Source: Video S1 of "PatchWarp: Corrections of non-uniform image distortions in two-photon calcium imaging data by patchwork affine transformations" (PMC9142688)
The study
The authors develop software (PatchWarp) for processing two-photon calcium movies from the cortex of awake, head-fixed, behaving mice. Its first step, rigid motion correction, shifts each whole frame in x and y to best match a template image; a second step, not applied in this movie, handles slow non-uniform distortion.

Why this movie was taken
It is an example for testing the rigid step. It shows neuronal cell bodies in the anterior-lateral motor area (ALM), imaged through a glass window in a camk2-tTA:tetO-GCaMP6s transgenic mouse. The grey signal is GCaMP6s fluorescence, brighter when calcium in a cell rises. The same frames are shown side by side: left, before rigid correction; right, after. Acquired at about 29 Hz (512 × 512 pixels); the movie covers about 17 s and is played sped up. The time stamp in seconds is at bottom left. No scale bar is given.

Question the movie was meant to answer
How does the image position behave from frame to frame on the left and on the right, and do the two sides differ?

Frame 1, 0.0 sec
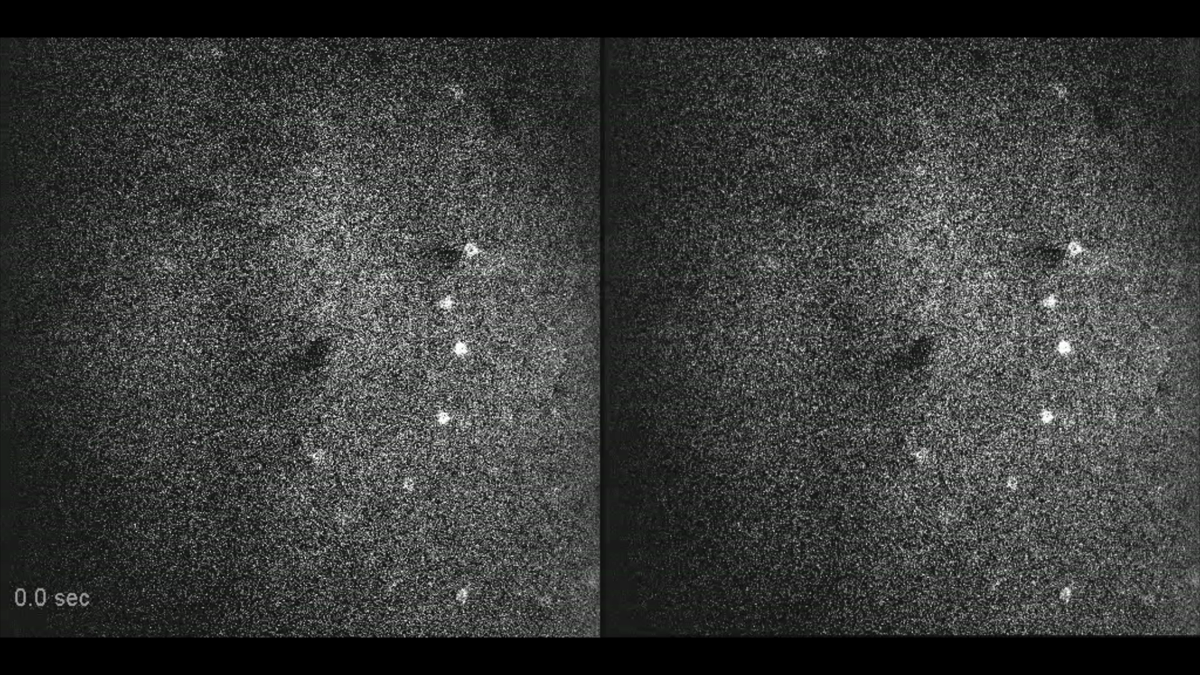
The system is a patch of ALM, a frontal area that in mice helps plan and drive licking, in an awake animal. The camk2 promoter directs GCaMP6s mainly to excitatory neurons. When such a neuron spikes, calcium enters through voltage-gated channels and binds the sensor, which brightens and then fades over roughly a second, so brightness is a slow, indirect report of firing. The brain is soft and floats in fluid, so licking, posture changes, breathing and pulse can shift it under the window within a few frames. The movie asks how far these cells are displaced together, and whether shifting whole frames removes that.

At this moment only a handful of somata stand out over a dim haze, probably neuropil and out-of-focus cells, so most neurons are likely near resting calcium. Some bright cells are rings, as expected when GCaMP stays out of the nucleus; others look filled, perhaps from high calcium, sensor in the nucleus, or a slice missing the nucleus. One frame cannot separate activity from high expression. The dark patches are probably blood vessels, which lack sensor and absorb light. The cells keep the same arrangement in both panels, with at most a slight offset; motion cannot be judged yet.

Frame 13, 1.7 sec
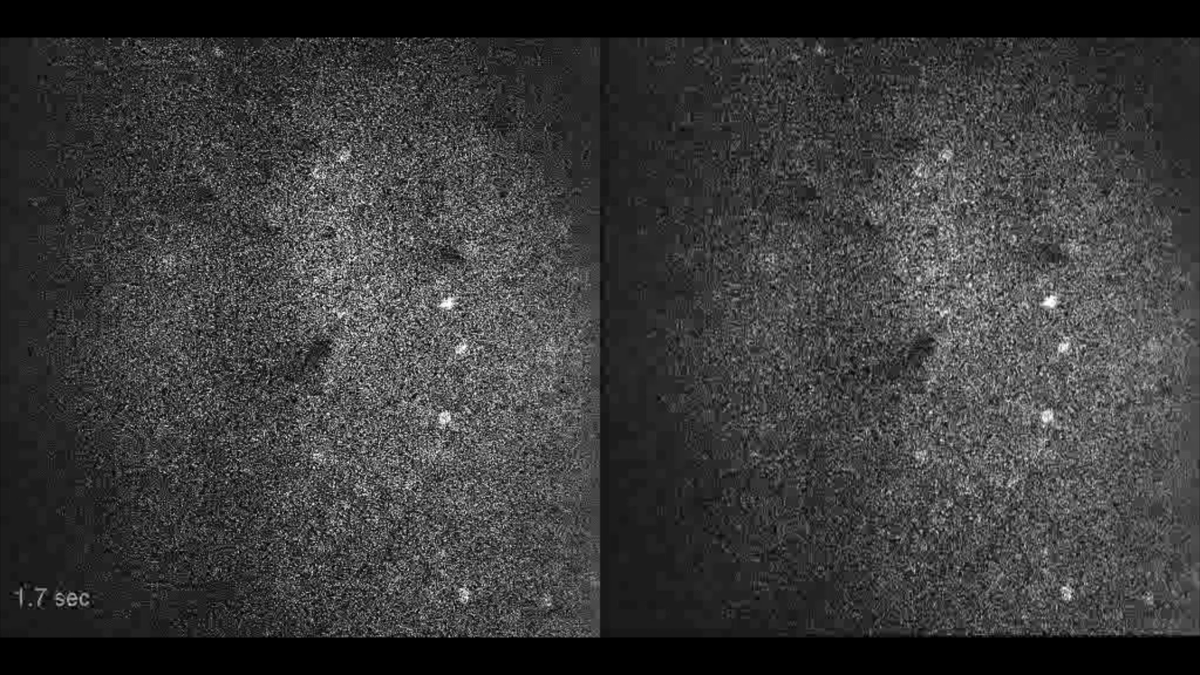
The neurons change calcium individually, while the tissue around them makes one brief sideways jerk and then settles. The ring-shaped soma beside the upper dark patch, bright at the start, fades over about 1.5 s until it is nearly lost. Its earlier brightness was therefore mostly calcium rather than high expression: probably a transient begun before the movie, now decaying as calcium is pumped out and GCaMP6s slowly releases it. The soma two below it also dims, while the one between them brightens to about 1.1 s and then eases. A soma in the upper middle becomes visible by 0.9 s, and one near the lower right corner rises and then fades. Such opposite, staggered changes among neighbours argue against a shared focus shift.

On the left, all the somata jump together by about a quarter of a soma's width at 0.1 to 0.3 s, return by about 0.6 s and then stay put; on the right they hold place throughout. A quick jerk and return suits a body or jaw movement, which is a guess. The fading appears equally in both panels, as expected, since rigid correction moves pixels without altering calcium signals.

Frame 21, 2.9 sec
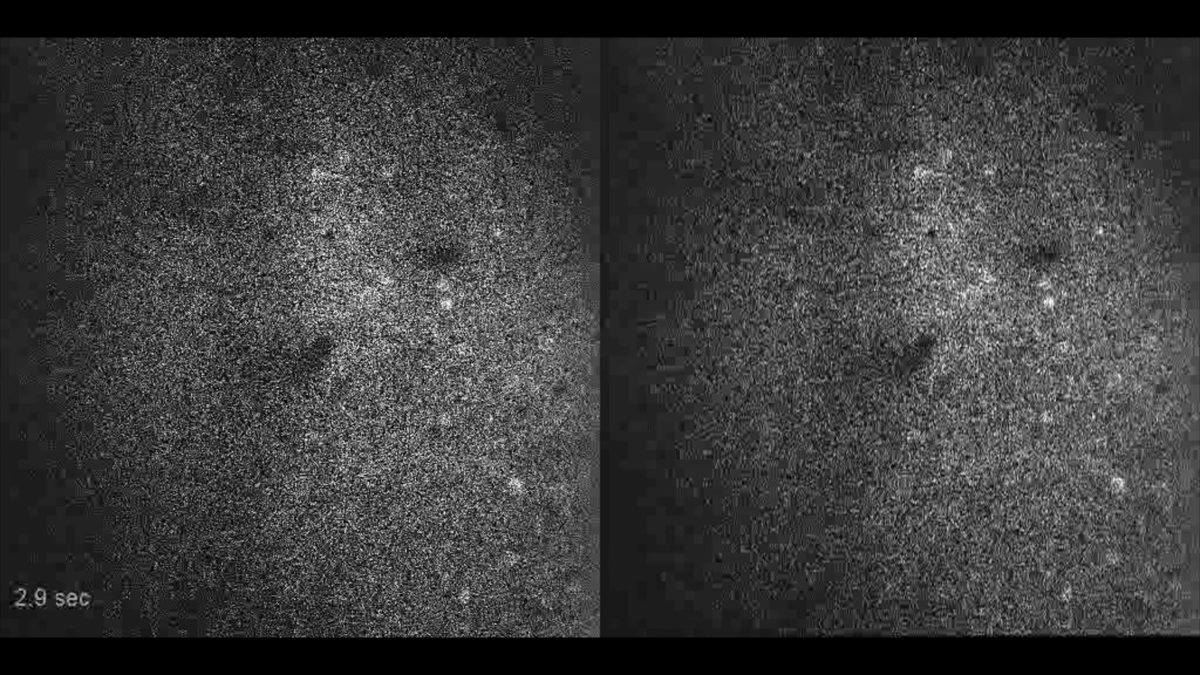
The active set of neurons turns over, with one group's calcium falling while different cells switch on. In the column of somata below the upper dark patch, the lowest stays bright until about 2.1 s and then fades toward a trace. The top one also dims but is still visible, and the soma near the lower right corner fades too. These are probably transients ending as spiking stops and calcium is cleared.

A previously invisible soma touching the column's top cell appears between 2.1 and 2.3 s and is still raised at 2.9 s, only a little weaker. The fast rise and slow fall suit a short spike burst read out by GCaMP6s. A brief focus shift is unlikely, because its neighbour does not jump with it. From about 2.7 s another soma lights up in the lower right, in a single step followed by a plateau, as a burst would produce.

The tissue is still: the somata on the left move by only a few per cent of their width, so the right panel has little to correct here.

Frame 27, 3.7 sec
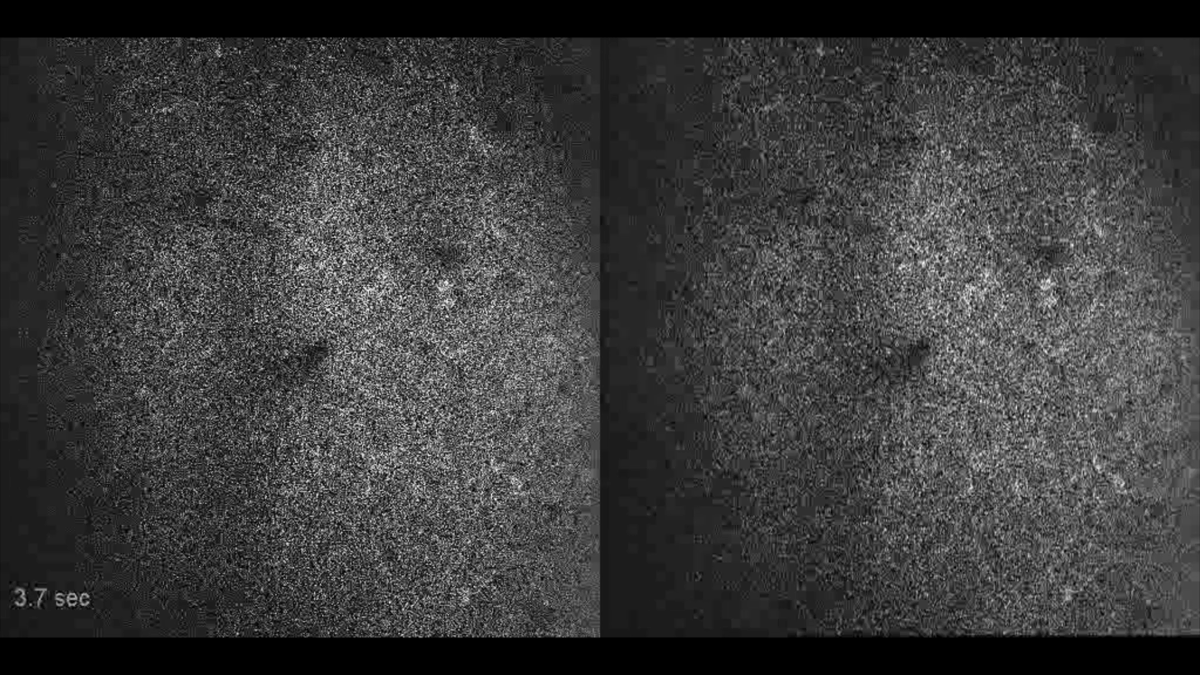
ALM passes through a lull, with several calcium transients ending and little new firing. The two somata in the upper middle fade to near baseline by about 3.4 s, and the lower right soma that lit at 2.7 s declines gradually. Both courses suit calcium clearance and slow GCaMP6s unbinding. In the pair below the upper dark patch, the upper soma brightens a second time by 3.2 s and then eases, while its lower partner continues its slow fade. This opposite behaviour in touching cells points to separate spiking rather than to the tissue moving.

The microscope probably keeps cutting the same plane. The small round dark spot in the upper middle and the dark patches, probably vessels, have no sensor and should report focus independently of calcium. They flicker in single noisy frames, but when neighbouring frames are combined they keep their place and contrast. Small depth shifts cannot be excluded, but somata about 10 µm across change brightness relatively little when displaced by a few micrometres [PMC7318612].

The somata are still in both panels.

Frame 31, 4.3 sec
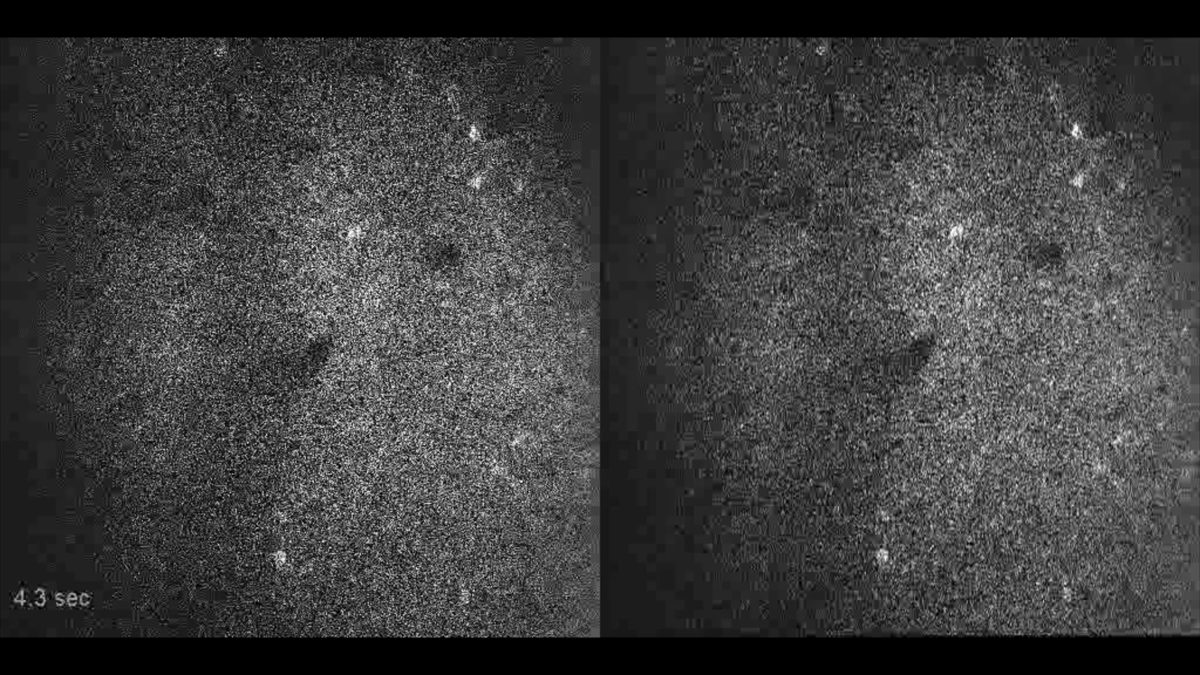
ALM recruits many neurons within about half a second, the largest burst of new activity so far. A soma beside the upper right corner's dark patch begins to brighten at 3.7 s, jumps at 4.0 s and stays bright. One in the lower middle rises in steps from 4.0 s. By 4.3 s another lights up below the first, one appears near the small dark spot in the upper middle, and several weaker ones join near the top, the right margin and the lower right. About twice as many somata are lit as at 3.7 s, while the pair under the upper dark patch fades.

Rises this fast suit spike bursts loading GCaMP6s with calcium. That distant cells start almost together suggests shared input, perhaps linked to a movement or a task event, but nothing in the movie reports behaviour. Refocusing is a poor explanation, because the background texture and the dark structures are unchanged across the burst and the cells do not start in the same frame.

The left panel is still until 4.3 s, and both panels show the same recruitment.

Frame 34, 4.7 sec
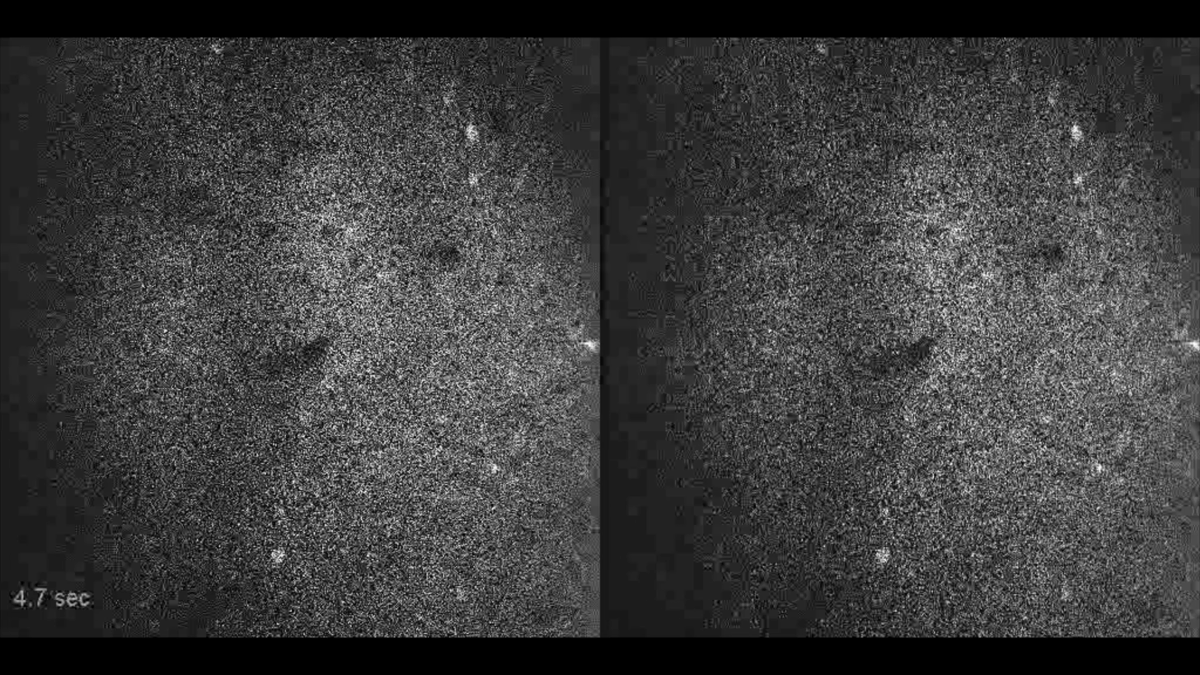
The neurons recruited around 4.0 to 4.3 s mostly keep their signal, and one more joins. A soma at the right margin is faint at 4.4 s and bright from 4.6 s, a rise over two or three tenths of a second that suits a spike burst loading GCaMP6s. The soma near the small dark spot in the upper middle dims by about a third after its onset but remains lit. The lower middle soma and the one beside the upper right corner's dark patch stay bright, and the one below the latter eases. Different cells therefore follow different courses, as expected if each reports its own spiking.

The tissue now jerks sideways. On the left, all the somata move together from 4.4 s and by 4.6 to 4.7 s sit about a fifth of a soma's width away from their resting place, while on the right they hold place. Rigid correction therefore removes this movement. The cells' brightness does not drop with the shift, so the jerk does not carry them out of the focal plane.

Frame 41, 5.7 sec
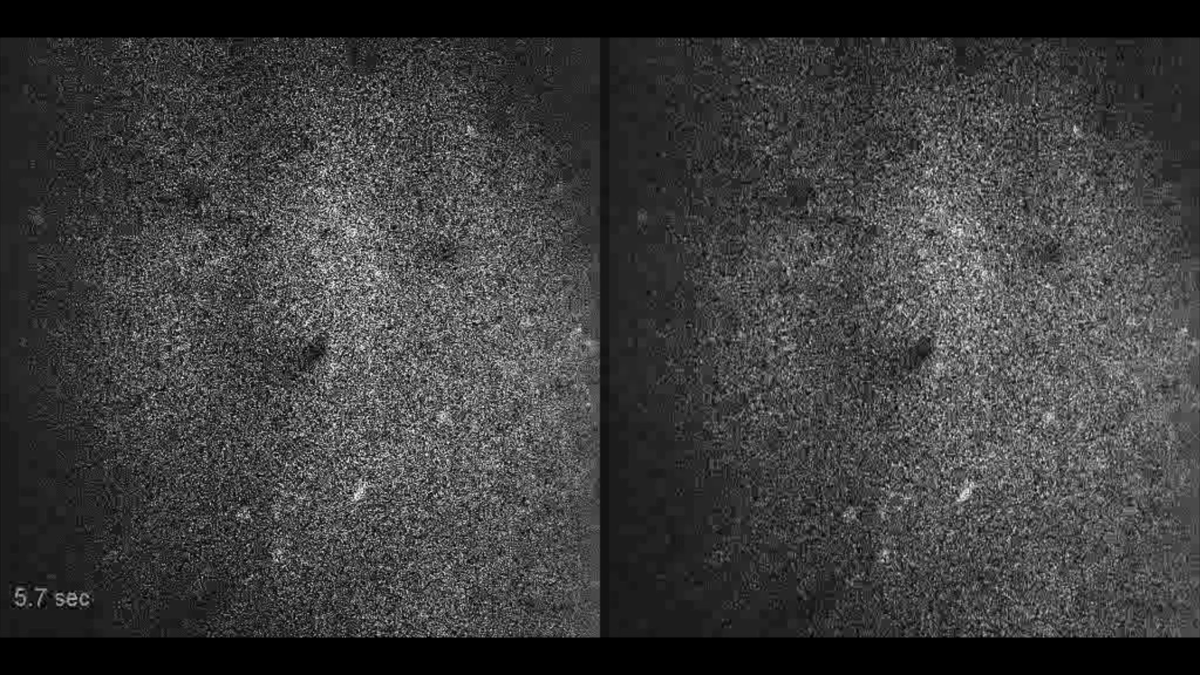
The neurons lit around 4.0 to 4.7 s are losing their signal, and a few others switch on. The soma beside the upper right corner's dark patch falls to about half by 5.7 s, while the one below it and the right-margin soma fall further. The lower middle soma declines over the same period. Such gradual, staggered dimming over about a second fits calcium clearance and slow GCaMP6s unbinding after spiking.

Two new transients begin against this background. A soma lights up near the lower middle one at 5.6 s, and a bright elongated one farther right follows at 5.6 to 5.7 s. A spike burst could produce either onset, since neighbouring cells continue their smooth decline rather than changing with them.

The tissue jerks again and farther than before: on the left, all the somata shift together by nearly a third of a soma's width from 5.5 s and are still displaced at 5.7 s, with the onsets falling inside this movement. On the right they stay put, so the correction removes the shared shift while the calcium changes remain.

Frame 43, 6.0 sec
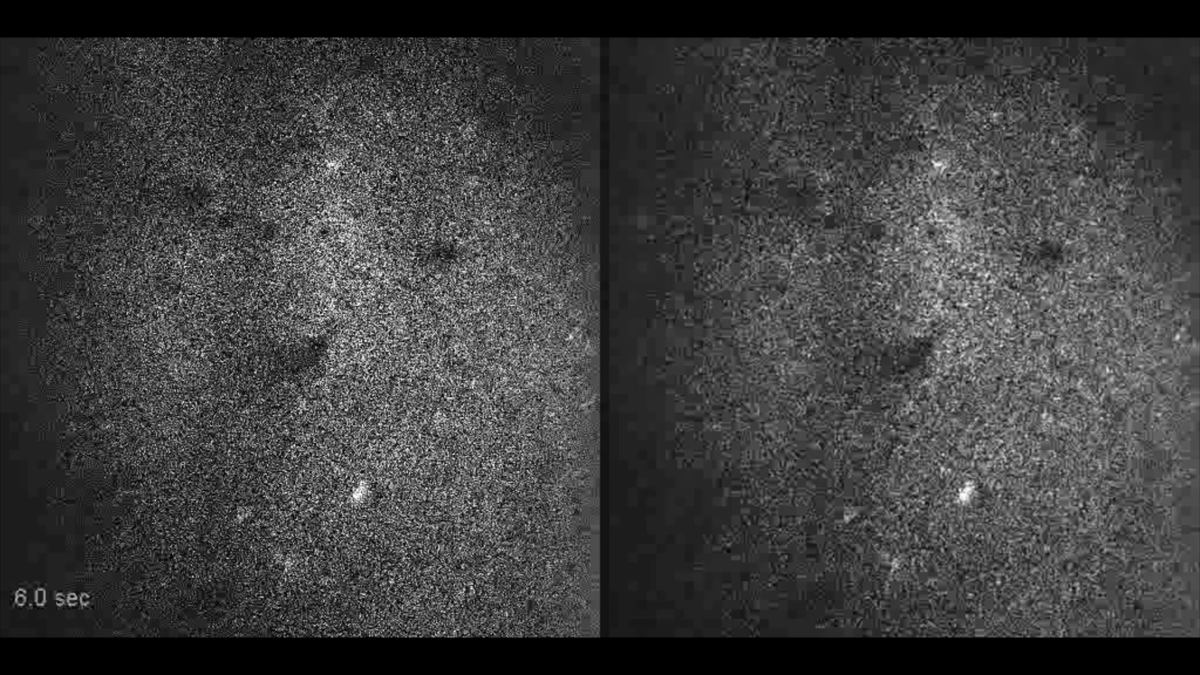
Several ALM neurons are entering calcium transients while the tissue is at its largest sideways displacement so far. The elongated soma that lit up at 5.7 s brightens further and looks broader by 6.0 s, as expected if continued spiking keeps loading its GCaMP6s and more of the cell rises above the noisy background. A soma in the upper middle, barely raised at 5.9 s, is clear at 6.0 s, and a fainter one lights in the lower middle. The soma that appeared near the lower middle at 5.6 s remains lit.

On the left, all the somata sit about a third of a soma's width from their resting place at 6.0 s; on the right they do not move. The correction is therefore doing its largest work here. The new somata appear equally in both panels, and the dark structures, which hold no sensor, look the same as before when neighbouring frames are combined. The movement is thus mainly in the plane, and spiking is the simplest explanation for the onsets. Whether the movement and the firing are linked cannot be told from one coincidence.

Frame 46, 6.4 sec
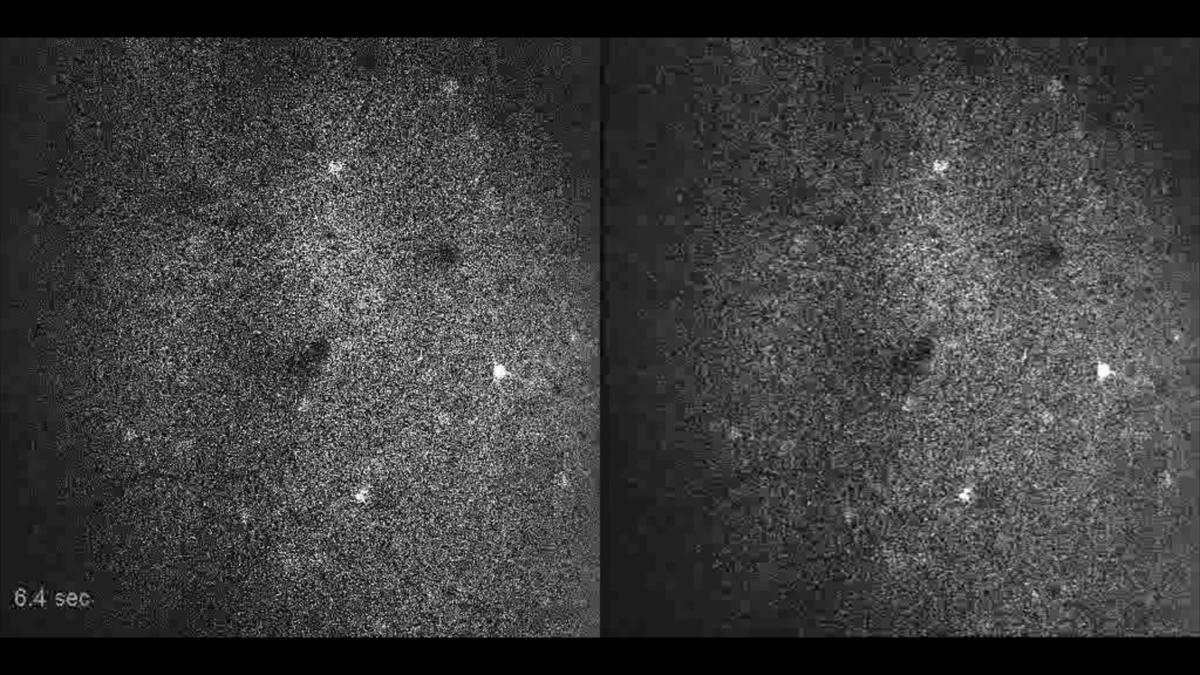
One ALM neuron probably fires a strong spike burst as others join more weakly. A soma on the right is barely raised at 6.2 s, very bright at 6.3 s and still bright at 6.4 s. It was dark throughout the movie until now, and its jump to a steady plateau within two frames suits calcium loading GCaMP6s quickly to a high level. Fainter somata also brighten by 6.4 s near the top, below the central dark patch and at the left, each at its own pace. The upper middle and lower middle somata persist, the latter only slightly weaker, so the cells already active are not replaced as they would be if the plane had changed.

The tissue swings back toward rest. On the left, the somata are displaced by about a quarter of a soma's width at 6.3 s and by only about an eighth at 6.4 s, all together; on the right they hold place. Both panels show the same onsets, so the correction leaves the calcium signals untouched.

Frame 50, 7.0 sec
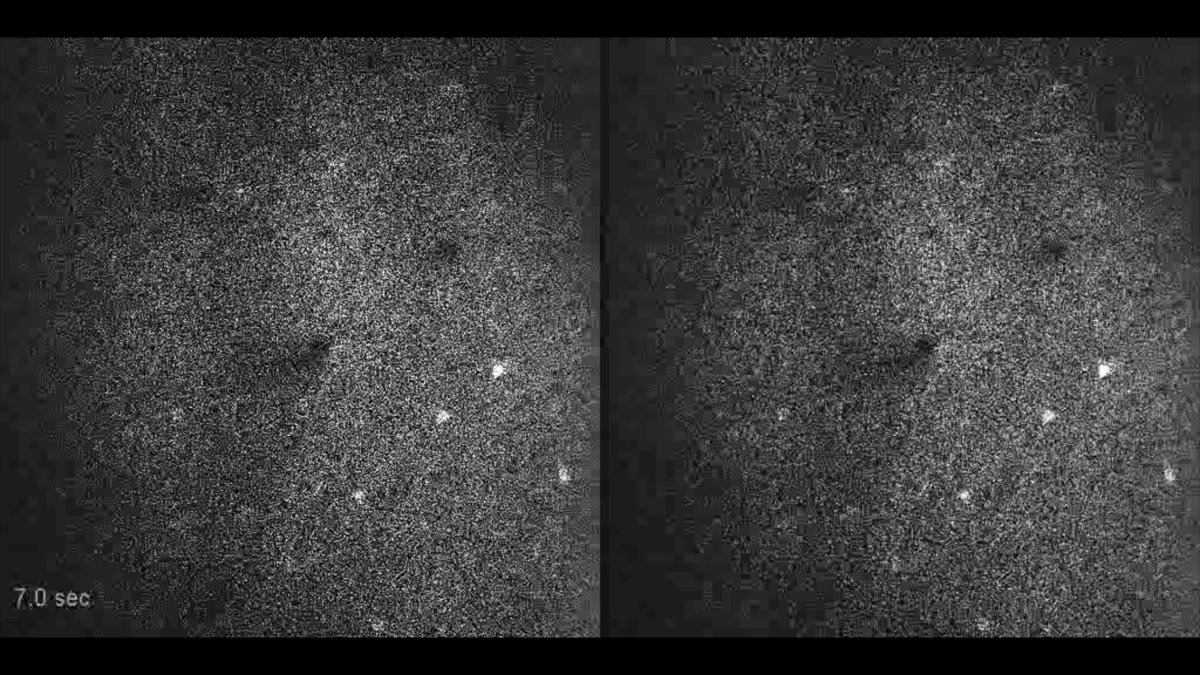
Individual ALM neurons change calcium in different directions while the tissue makes another sideways jerk. The soma below the very bright right-hand one, faint at 6.4 s, brightens by 6.6 s and stays bright. It occupies the place of the lowest soma in the column that was active at the start, so the same neuron has probably fired again. The upper middle soma fades from 6.6 s to about a third by 7.0 s, and the lower middle one weakens more slowly. Calcium clearance could produce both declines. A soma near the right margin strengthens over the same period and is clearest at 7.0 s, a stepwise rise that suits repeated spikes adding calcium.

On the left, the somata come back close to rest by about 6.6 s and then move together again, by about a quarter of a soma's width at 7.0 s. The right panel holds them steady and shows the same brightness changes. Since some cells gain and others lose signal during the same jerk, the movement does not explain the turnover.

